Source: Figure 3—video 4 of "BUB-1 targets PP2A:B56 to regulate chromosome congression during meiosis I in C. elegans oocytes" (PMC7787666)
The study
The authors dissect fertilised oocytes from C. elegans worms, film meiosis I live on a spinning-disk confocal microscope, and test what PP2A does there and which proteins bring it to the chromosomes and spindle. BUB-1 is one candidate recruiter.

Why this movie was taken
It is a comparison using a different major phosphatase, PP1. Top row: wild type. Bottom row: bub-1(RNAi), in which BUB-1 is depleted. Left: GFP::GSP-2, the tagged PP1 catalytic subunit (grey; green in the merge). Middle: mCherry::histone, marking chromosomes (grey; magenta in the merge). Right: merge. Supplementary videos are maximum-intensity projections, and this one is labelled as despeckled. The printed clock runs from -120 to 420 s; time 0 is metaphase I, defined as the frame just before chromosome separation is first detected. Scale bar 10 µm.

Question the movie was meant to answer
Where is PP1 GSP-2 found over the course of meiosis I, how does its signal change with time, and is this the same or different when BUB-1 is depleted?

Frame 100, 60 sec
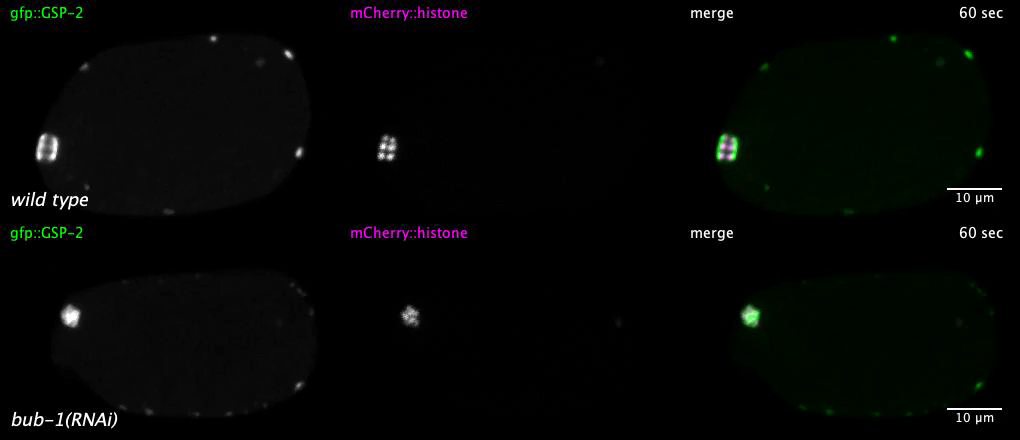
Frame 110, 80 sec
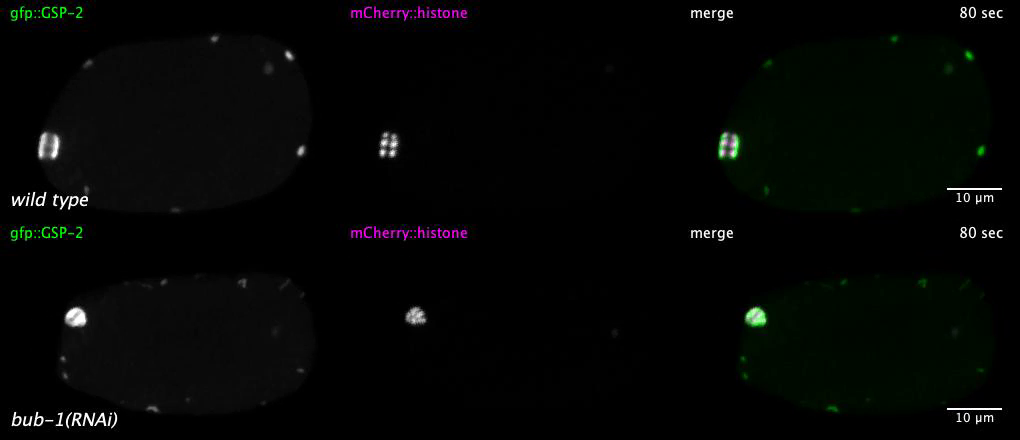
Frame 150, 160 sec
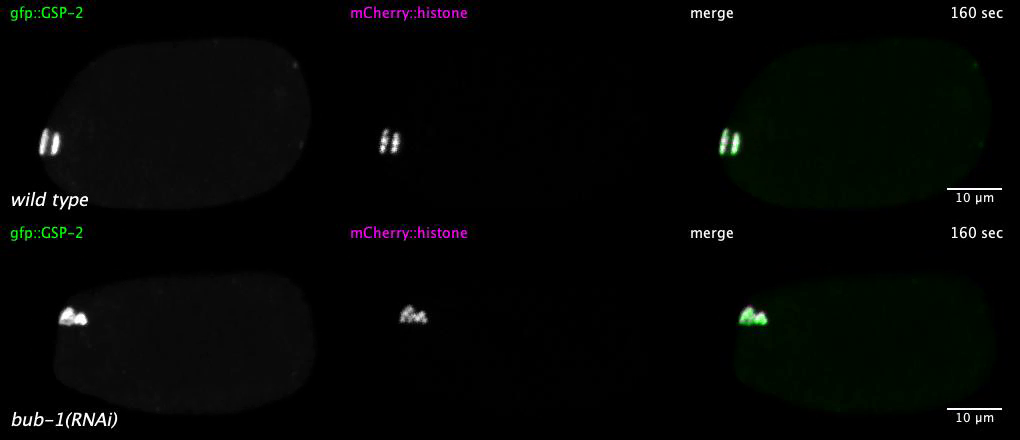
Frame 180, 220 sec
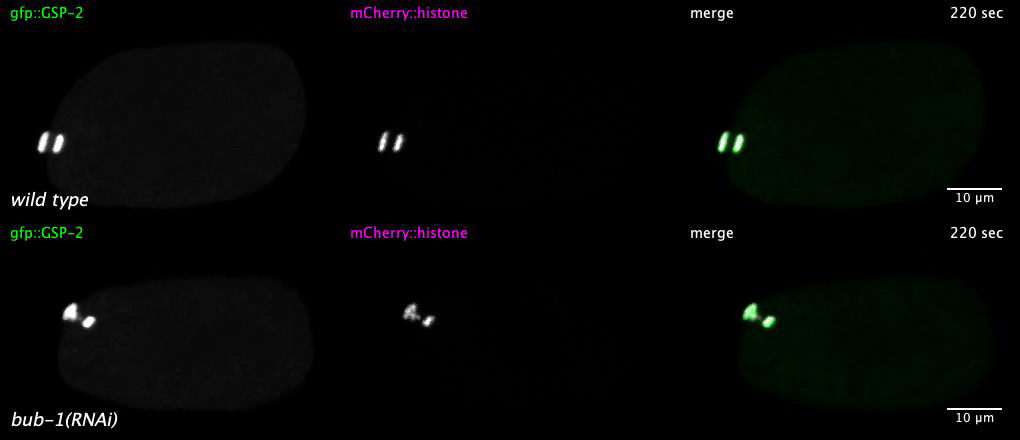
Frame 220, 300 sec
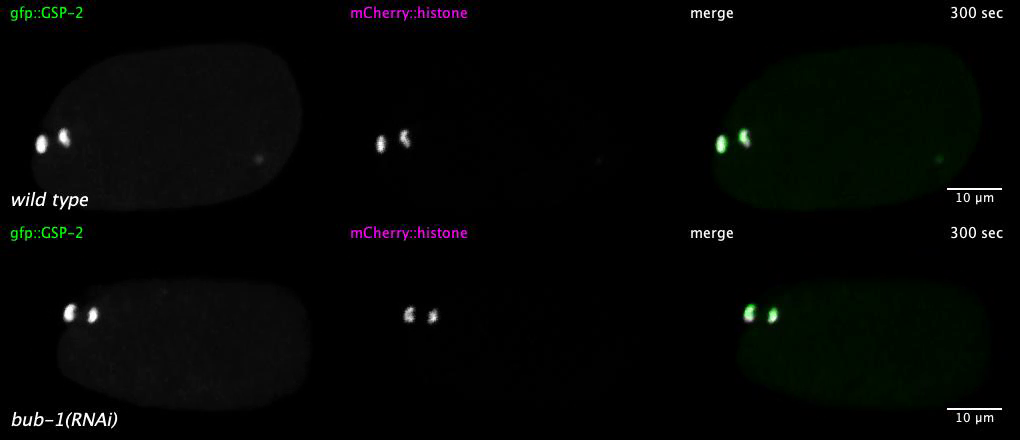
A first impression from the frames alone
Presumed sperm chromatin gains and loses PP1 in step with the egg-retained chromosomes. Frames: the distant histone spot has little GSP-2 before anaphase, carries weak GSP-2 from about 60 s, is clearly GSP-2-positive at 300-320 s, and fades toward 360 s while its histone stays detectable. It drifts in and out of the volume. Established knowledge: sperm DNA in the fertilised worm oocyte is kept away from the meiotic spindle. Inference: chromatin without a meiotic spindle still reports a cell-wide PP1-docking cycle, so a cytoplasmic signal, rather than tension or homologue separation, would time loading and release. Transient PP1 on paternal chromatin could also matter for its own phosphorylation state, which is a guess.

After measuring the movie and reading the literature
Sperm DNA briefly binds PP1 during anaphase
In one just-fertilised worm egg, a spot that is almost certainly the sperm's DNA, far from the egg's own dividing chromosomes, carried the phosphatase PP1 during the first meiotic anaphase and then lost it, roughly when the egg's chromosomes did.

A fertilised C. elegans oocyte holds two genomes: maternal chromosomes divide on a spindle at one pole, while compact sperm DNA drifts near the other. Does the faint distant histone spot gain and lose PP1 (GFP::GSP-2) as the maternal chromosomes do?

First, what could not be tested. There is one GSP-2 movie, no z-stack, no paternal-only histone, and no manipulation of Cdk1, anaphase or a PP1 dock. Cause and mechanism are open, and the wild-type spot is out of view at -40 to 40 s and 120-280 s.

What is seen, in 1 of 1 wild-type oocyte: the spot has full histone and little GSP-2 at -120 to -60 s (GFP -5 to 178), is bright at 60-100 s (826-1468) and 300-320 s, and falls from 1456 to 90 between 320 and 420 s while histone stays at 457-502. The fall is the same for three aperture sizes. Focus and bleaching cannot explain it. In 1 of 1 bub-1(RNAi) oocyte GSP-2 rises from 26 to 472 between 40 and 100 s; its loss is unseen. Sperm spots in PPTR-1, CLS-2 and PAA-1 movies lack a sustained GFP signal, though single values reach about 4 s.d.. Identity as sperm DNA is inferred from place, shape and the paper's schematic.

What speaks against a simple story: GSP-2 is low but not zero before anaphase; the bub-1 series dips at 40 s and reaches only a third of wild type; and histone-free GSP-2 blobs occur in the interior, one near where the sperm later appears. A passing particle remains possible for the gain, but fits the loss poorly.

'In step' is approximate. Sperm reaches half its 320-s ratio at about 339 s and the egg set at 376 s, but clipped oocyte pixels hide the plateau; a true plateau 1.5 to 2 times higher would cut or abolish that gap. I do not claim an earlier release. In bub-1, sperm loading does look later than the oocyte's, in one oocyte.

The reading: in this oocyte PP1 loaded and left chromatin that was not on the meiotic spindle, which fits a cytoplasm-wide anaphase signal. Cdk1 and MEL-28 are untested guesses.

The source text searched, Figure 3 and its supplement 3 do not report it. The principle is in print: BAF-1 labels both genomes in anaphase I and neither in metaphase II, and shared-cytoplasm control is proposed for anaphase II. What is left is PP1 on sperm chromatin, one oocyte for the full cycle. The 2016 paper on PP1 docking could not be opened and may show it.

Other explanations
1. Focus or drift artefact: loss about 3% (histone 457-502 throughout a 16-fold GFP fall); gain about 8% (before anaphase histone is full and GFP low, but there are gaps and half-strength histone at 60-100 s).
2. Bleed-through or autofluorescence: about 1%. GFP changes at constant histone; no sustained signal with PPTR-1 or CLS-2.
3. A separate GSP-2 particle passing over the DNA: about 10% for the gain, about 3% for the loss. For: bright cortical foci up to about 140 s, and histone-free interior blobs, one near the later sperm position. Against: GFP follows histone within about 3 px at 60, 80, 100, 300, 320 and 340 s, and foci are gone by about 200 s. In bub-1 the sperm spot and the histone-free blob are separate objects at 80 s.
4. Not sperm DNA: about 5%. Tested only by position and shape.
5. Bleaching: about 1%; the polar-body set stays bright to 420 s.
6. PP1 comes with early envelope assembly around sperm DNA: about 40%, overlaps with the main explanation, not separable here.
7. Two separate episodes rather than one retained load: cannot be excluded, because 120-280 s is unobserved; faint fading blobs at 140-160 s (GFP 369, 154; histone 0-34) do not settle it.

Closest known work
NEAREST OPENED: PMC11288632 (eLife 2024). Maternal GFP::BAF-1 is absent from maternal and paternal chromatin at metaphase I and II and labels both at anaphase I and II; paternal ratios from fixed embryos. Same: loading on both genomes in anaphase I, gone afterwards. Left as new: the protein (PP1 GSP-2) and a live view of its loss from sperm chromatin, in one oocyte.

PMC10668030 (opened; J Cell Sci 2023): BAF-1 on sperm and oocyte chromatin has similar dynamics, attributed to universal signalling in the shared cytoplasm triggered by anaphase II. The cytoplasmic-signal idea is therefore not new.

PMC5094371 (Hattersley 2016; id from a check's reference list): PP1 docked by a nucleoporin in meiosis. Not openable; whether it shows sperm PP1 is unknown, and it is the likeliest place.

PMC4920428 (opened): MEL-28 on oocyte meiotic chromosomes; passages found do not report PP1 on sperm.
PMC11042349 (opened, searched passages only): Ran-GEF returns to chromatin in meiotic anaphase; nothing found on worm sperm.
PMC12714725 (opened, searched passages): GSP-1/2 and polarity; no sperm DNA found.
PMC7289584 (opened, searched passages): review; ELYS recruits PP1 to kinetochores.
PMC3480639 (abstract only): Repo-Man brings PP1 to chromatin at anaphase onset in human cells.

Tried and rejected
Automatic spot finding confused the wild-type spindle in fig3-video1 with sperm (rerun with a restricted mask) and a fixed hot pixel at (255,73) in fig1-video4 (ignored). Following the GFP blob through the histone gap gave no secure track. Comparing absolute sperm and oocyte GFP/histone was dropped: the sperm histone is dim, despeckled, near the display floor and coarsely coded. Wild type versus bub-1 amount was dropped as a claim: n=1 each, uncertain alignment. A firm earlier release of sperm was dropped after the clipping test. The top row of fig3-video3 gave no reliable sperm spot; both its rows are printed 'wild type' although the caption says the movie compares wild type and bub-1(RNAi), so its genotype is not used.

